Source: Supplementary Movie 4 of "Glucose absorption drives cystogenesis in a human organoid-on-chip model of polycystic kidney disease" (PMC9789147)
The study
The authors grow kidney organoids from human pluripotent stem cells carrying gene-edited mutations that model polycystic kidney disease (PKD), a disease in which fluid-filled cysts arise from tubules. They place the organoids in microfluidic chips to ask how fluid flow and exposure to culture medium affect them.

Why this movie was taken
It is the flow example of a set of three; the other two show static conditions without pumped flow. One PKD2-/- organoid (male WTC11 iPS cell background) is attached in a Matrigel/Geltrex-coated channel 0.4 mm high and 3.8 mm wide, with medium pumped over it at a wall shear stress of 0.2 dynes/cm2. Such organoids have cystic and non-cystic compartments, which the paper describes as less and more cell-dense; they are not labelled in the frames. Single panel, phase contrast, greyscale, no fluorescent marker. The label reads 'Fluidic'; the flow direction is not marked. One frame every 5 min, printed clock 00:00 to 04:25 hr. Scale bar 200 µm. The authors note that bubbles sometimes arise in the tubing.

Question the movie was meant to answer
What happens, if anything, to the size and shape of each part of the organoid over hours of flow?

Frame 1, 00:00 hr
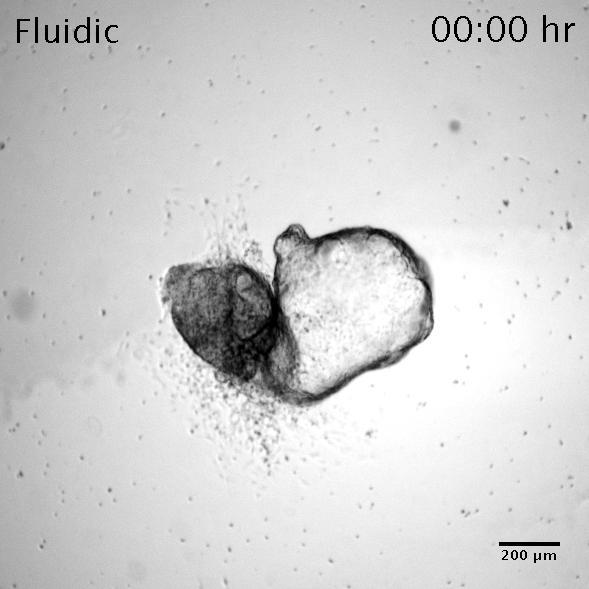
This organoid has lost polycystin-2, a cation channel of primary cilia and the ER, without which human kidney tubules tend to balloon into cysts. Two compartments lie side by side. The larger, about 500 µm across, is probably the cyst: it transmits light as a fluid-filled cavity would, inside a thin, dark-edged wall that is most likely epithelium. The smaller, dense body absorbs and scatters light, as expected of packed tubules and stroma, and contains rounded outlines that may be tubule segments or small lumens. Cells scattered over the coated floor around the dense part, some elongated, look like stromal cells crawling out, which would help anchor the organoid.

A cyst grows when its epithelium moves solute, and water follows, into a sealed lumen while the wall stretches or adds cells. In other PKD models, chloride secretion drives this; uptake of solutes from the medium is another possible route. Flow could act through shear on the cells or by renewing the medium and its nutrients, and this movie alone cannot separate them.

At time zero the cyst is already well expanded, yet its outline is uneven, with a small bud near the junction and a flattened lower flank, so the wall does not look uniformly taut. One frame cannot show whether it is swelling.

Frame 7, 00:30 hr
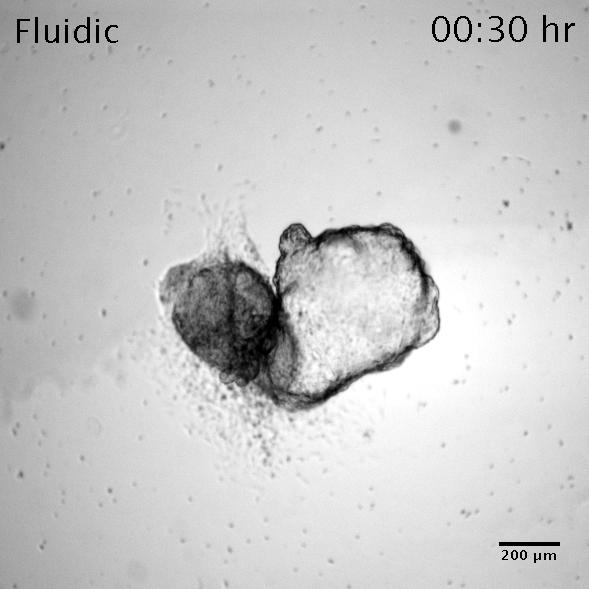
The cyst is swelling slightly while its wall buckles, so it gains area without becoming smoother or tauter. Over half an hour its contour becomes scalloped, first at the far end and later along the upper margin, while the far lower flank pushes out by roughly 20 µm. The projected cyst grows by about 6%, with nearly all of its free margin moving outward and almost none drawing back. Cell division is too slow to explain this, so the existing epithelium is probably being rearranged around a lumen that is taking in fluid. Thinner or less contractile patches would yield first, while actomyosin or attached matrix holds the stretches between them; flow drag might also deform a soft wall.

Slackening through fluid loss is the less likely reading, although the cyst's height is unseen and a sinking roof could widen the footprint too. The lumen also looks less clear, consistent with the roof or floor wall thickening or folding, though part of that dimming falls in the first 15 minutes, when focus was still settling.

The dense compartment keeps its overall size, but its outer lobe spreads by under 10 µm and small rounded buds sharpen along its lower edge, perhaps tubule ends shifting within the tissue.

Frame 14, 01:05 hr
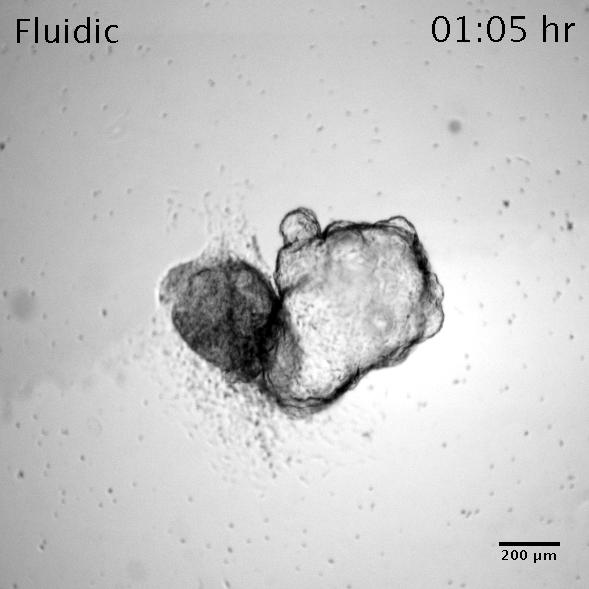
The cyst is now pushing out at several separate places, as expected of fluid pressure acting on an unevenly yielding wall. The bud near the junction barely moves until about 00:35, then advances by about 45-50 µm in the next half hour, with its largest step in the last five minutes. It becomes a rounder, clearer vesicle above a narrow neck, as if its lumen were filling. Other lobes bulge by some 30-40 µm from the far upper corner and the lower end, and less from the far side, while darker, folded wall on the lower flank holds its place or dips inward by about 10 µm.

The cyst gains another 8% of projected area and its outward movement far exceeds the local retreat, which favours net filling. Epithelium moving solute and water into the lumen would inflate the thinnest or least contractile patches first. Contraction elsewhere could squeeze existing fluid into them as well, but the dip in the flank is too small to supply all of the bulges; the cyst's height remains unseen.

The dense compartment barely changes, and its small lower buds have become indistinct, so they may have moved out of the focal plane rather than being remodelled.

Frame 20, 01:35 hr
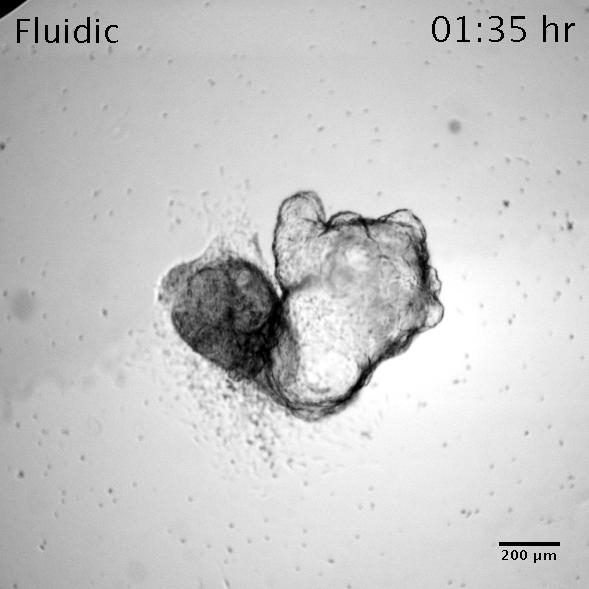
The bud near the junction opens into a broad lobe of the cyst rather than pinching off as a vesicle. Its tip advances roughly another 50 µm, fastest in the first minutes and then more slowly, and by about 01:20-01:25 the fold at its neck and the notch on its dense-compartment side have largely smoothed out. That fold or contractile band has probably yielded, letting folded epithelium spread under luminal pressure; this is too quick to need new cells.

The cyst also reshapes at its other end. The lower end pushes out by some 30-50 µm while the far flank just above it draws inward by about 15-35 µm, so a waist forms and the oval outline becomes lobed. The opposite upper corner swells by about 30 µm, and the upper wall, still marked by a sharp crease beside the lobe, is carried outward by a similar amount. The retreat of the flank accounts for less than a third of the area gained elsewhere, and the cyst as a whole grows by about 7%, its fastest rate so far. Net filling therefore leads, with some fluid probably shifted from the flank. Local resistance, from contractile cells or stiffer matrix, probably sets where the wall yields.

The dense compartment holds its size. A dark edge entering the field from 01:20 may be a bubble, which could alter local flow, but the bud's expansion began before it.

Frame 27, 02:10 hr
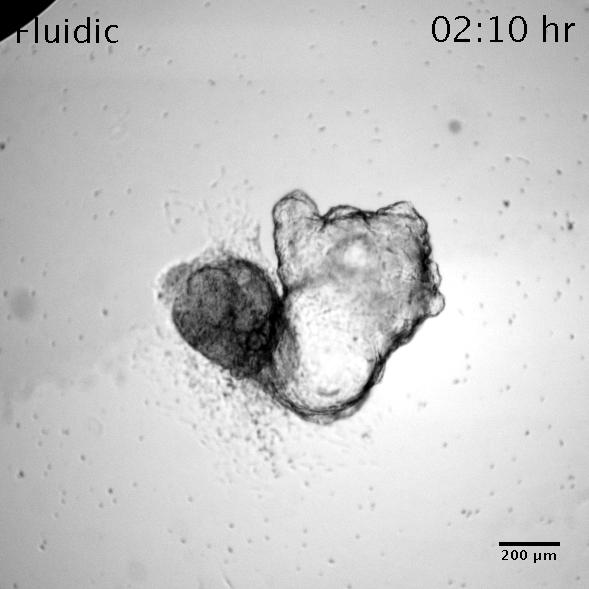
The cyst is still expanding, but at little more than half its previous rate. It gains about 4% in area over these 35 minutes. The lobe beside the junction nearly stops lengthening after about 01:55, and its tip leans some 30 µm toward the dense compartment's side as its opposite flank draws in. Meanwhile the upper wall and far upper corner rise gradually by about 20 µm, and the lower end bulges out by some 25-40 µm.

The far flank between the upper cyst and that lower bulge does not recover: it sinks inward by roughly another 10-15 µm, and more beside the small blister, deepening the waist. Retreat covers about a third of the area gained elsewhere, so net filling and a shift of fluid toward the lower chamber probably act together; unseen height could still alter the balance. The lobe may be short of slack epithelium for now, so that pressure acts on other patches. The creases persist and the far wall becomes more finely crinkled, so parts of the epithelium remain folded, probably held by contractile cells or matrix. The lower cyst transmits light over a wider area while the floor cells stay equally sharp, so its roof or floor is probably thinning or unfolding.

The dense compartment does not visibly grow; the rounded outlines near the junction are sharper, possibly tubule segments coming into view.

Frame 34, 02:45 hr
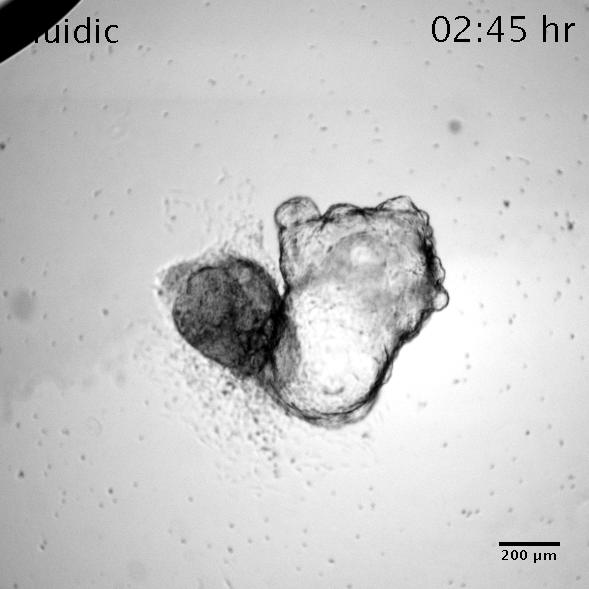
The cyst keeps filling, but one lobe now gives ground while other patches yield. The lobe beside the junction shortens gradually by about 20 µm and rounds up above a dark band at its base, and the wall below it, facing the dense compartment, draws inward by roughly 10-15 µm. Over the same period the lower end and lower flank push out by some 25-45 µm, the largest gain of this interval, while the far upper corner rises by about 20 µm and the small blister on the far side moves out and rounds.

The cyst's area rises by about 5%, and the retreat is only about a sixth of what is gained elsewhere. Net filling therefore remains the better explanation, with the shrinking lobe passing a little of its fluid to other pockets. The basal band springs from the same upper crease as the fold that yielded around 01:20, but it meets the dense-compartment side about 60 µm nearer the lobe's tip, so it is more likely a second fold than the first one returning. It could be tightened by actomyosin or be a passive buckle in a lobe that has lost pressure; drag on the soft wall could also tilt the lobe.

The dense compartment and its outer lobe keep their size, so the growth stays with the cyst.

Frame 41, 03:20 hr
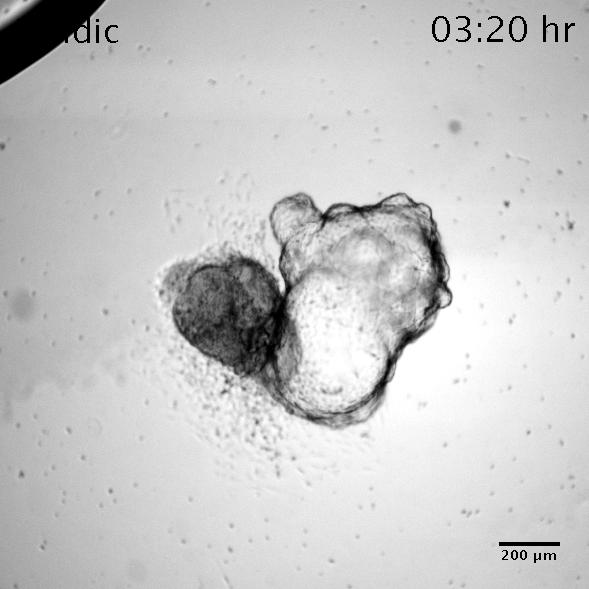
The cyst is filling outward again, and the constriction on the junction-side lobe changes place. The band at the lobe's base holds until about 03:00, then fades over the next ten to fifteen minutes. The lobe broadens toward the dense compartment by roughly 15-20 µm, and a new notch appears about 55 µm nearer the cyst's body, close to where the first neck had been, with a fainter fold arcing from it to the upper crease. The lobe therefore takes in more wall as one fold lets go and another takes the strain; its base is wider but still partly folded.

Meanwhile the far wall moves out by some 10-25 µm and its fine crinkles merge into broader, smoother bulges, as expected if luminal pressure is pulling slack epithelium flat. The cyst gains about 4% in area with almost no retreat along the margin, so net filling fits well. Secretion or solute uptake would add the fluid, and yielding folds would decide where it goes. A jump between fold positions suits a buckled sheet under changing pressure, or contractile cells relaxing in one place while others hold.

The clear lower chamber gains a sharper curved upper border, perhaps a fold or overlapping wall. The dense compartment keeps its size, so the expansion remains confined to the cyst.

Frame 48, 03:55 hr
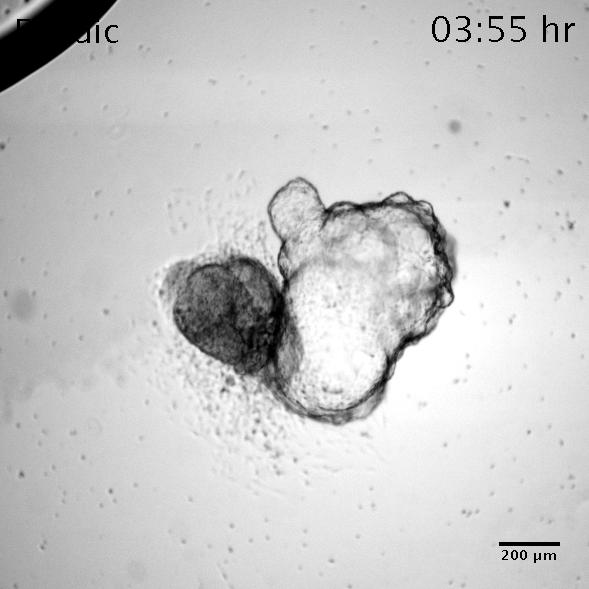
The cyst is still gaining projected area, about 4% in this interval, and the junction-side lobe again takes the largest advance. Its tip moves out by about 50 µm, at a steady 10 µm or so every five minutes until 03:45 and then nearly stalling. The arc of folded wall at its base fades by about 03:40, although the notch facing the dense compartment remains. The lobe had therefore not used up its slack at 02:10: it still held folded or stretchable wall. Minutes are too short for new cells, so luminal fluid is probably unfolding and stretching existing ones.

The neighbouring upper crease stays sharp but is carried outward by about 15 µm. The in-focus far wall moves outward only slightly, although from about 03:40 a blurred bulge appears beyond it, probably epithelium swelling out of the focal plane. The lower end retreats by roughly 10 µm, too little to account for the lobe by itself, so net filling plus some redistribution fits best.

The curved border above the clear chamber fades and the upper cyst transmits more light while the floor cells stay equally sharp, consistent with a fold flattening rather than a fixed partition. The dense compartment does not visibly grow.

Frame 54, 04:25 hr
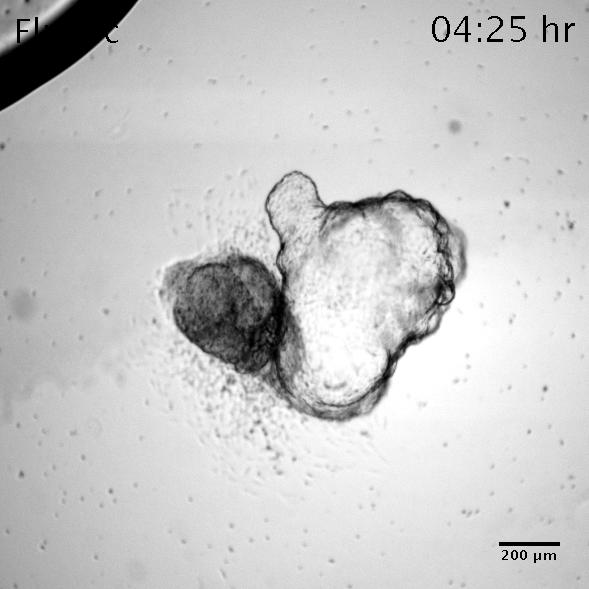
The cyst ends the movie still filling, with its clearest gains on two fronts. The junction-side lobe lengthens by about 20 µm, while the blurred bulge beyond the far wall grows by roughly 30 µm. That bulge is probably epithelium expanding above or below the focal plane. The lower end retreats by only about 10 µm, so net filling plus some redistribution still fits best. The upper cyst loses its mottled shading while the floor cells stay equally sharp, consistent with a folded roof or floor unfolding, but the upper crease and far wrinkles remain, so slack epithelium is not exhausted.

Oblique streaks at 04:05, probably carried debris, suggest the medium still moves despite the encroaching bubble. The lobe extends across their axis, which weakens simple drag as its cause.

Over 4.4 hours the cyst's projected area grew by about half, rising in every interval even while single lobes advanced or retreated, and the dense compartment's area barely changed. That fits fluid entering a sealed lumen, rather than general tissue growth, but cannot distinguish secretion from solute uptake, or shear from medium renewal.

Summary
This PKD2-/- organoid combines a probable fluid-filled cyst, bounded by thin epithelium, with a dense body that probably holds tubules and stroma. The cyst enlarged throughout. By 00:30 its wall was scalloped, yet its area had already risen by about 6%. By 01:05 several patches bulged out, and a bud near the junction became a rounded vesicle, which opened into a broad lobe around 01:20. From 01:05 to 02:45 the lower end also pushed out while the far flank above it drew in until about 02:10, giving a waisted outline. The lobe shortened around 02:45 above a second fold, which let go after 03:00. The lobe then lengthened again until 04:25, its tip ending about 170 µm from where the bud started. The dense body kept its size.

The simplest account is that fluid enters a closed lumen, and folds or contractile patches decide where the existing epithelium yields. Minutes-long movements are too quick for new cells. Local retreats never exceeded about a third of the area gained elsewhere, so fluid shifting between pockets was secondary. Secretion and solute uptake, the two likely fluid sources, were not visible.

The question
The movie answers this largely. The cyst's projected area rose by about half over 4.4 hours, from roughly 0.26 to 0.39 mm². It rose in every interval, at 23,000-40,000 µm² per hour, fastest before about 01:35, and its outline changed from a smooth oval to a lobed, wrinkled form. The dense compartment's area changed by no more than a few percent; its outer lobe spread by about 10 µm, mostly early.

Height is unseen, so volume gain is inferred, though the channel caps it at 0.4 mm. The companion movies help, with one organoid each. Under non-diffusive static conditions cysts changed shape without clear enlargement; with ample static medium a cyst swelled strongly without pumped flow; and under flow a control organoid kept its size while a PKD cyst grew with a similarly scalloped wall. Pumped shear is therefore probably not required, and access to medium may matter more. A nearby bubble after 01:20 adds uncertainty about local flow here.

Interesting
First, the wall wrinkled while the cyst enlarged (00:30 onward). The epithelium may hold spare area, or contract in places while pressure pushes out others; confinement under a channel ceiling lower than the cyst is wide may also favour sideways lobes. I am confident of the wrinkling during growth, but not of its cause. Three-dimensional imaging of a membrane reporter, with lumen pressure measurements, would test this.

Second, the lobe's constriction jumped between positions: a first neck yielded around 01:20, a second fold about 60 µm nearer the tip darkened by 02:45, and after 03:10 a notch appeared back near the first site. This could be passive buckling between two preferred folds or local actomyosin bands. The positions are fairly clear; contractility is a guess. Live myosin imaging, local laser cutting and blebbistatin would separate them.

Third, the dense body's core looks rounder and more distinct from its outer lobe (compare 00:00 with 02:10 and 04:25), and its upper edge near the cyst shifts by about 25-30 µm while its far edge stays put. The reshaping cyst may be pulling or pressing on anchored tissue, or the tissue may be compacting. Confidence is low. Lineage reporters with confocal stacks, and puncturing the cyst, would test this.

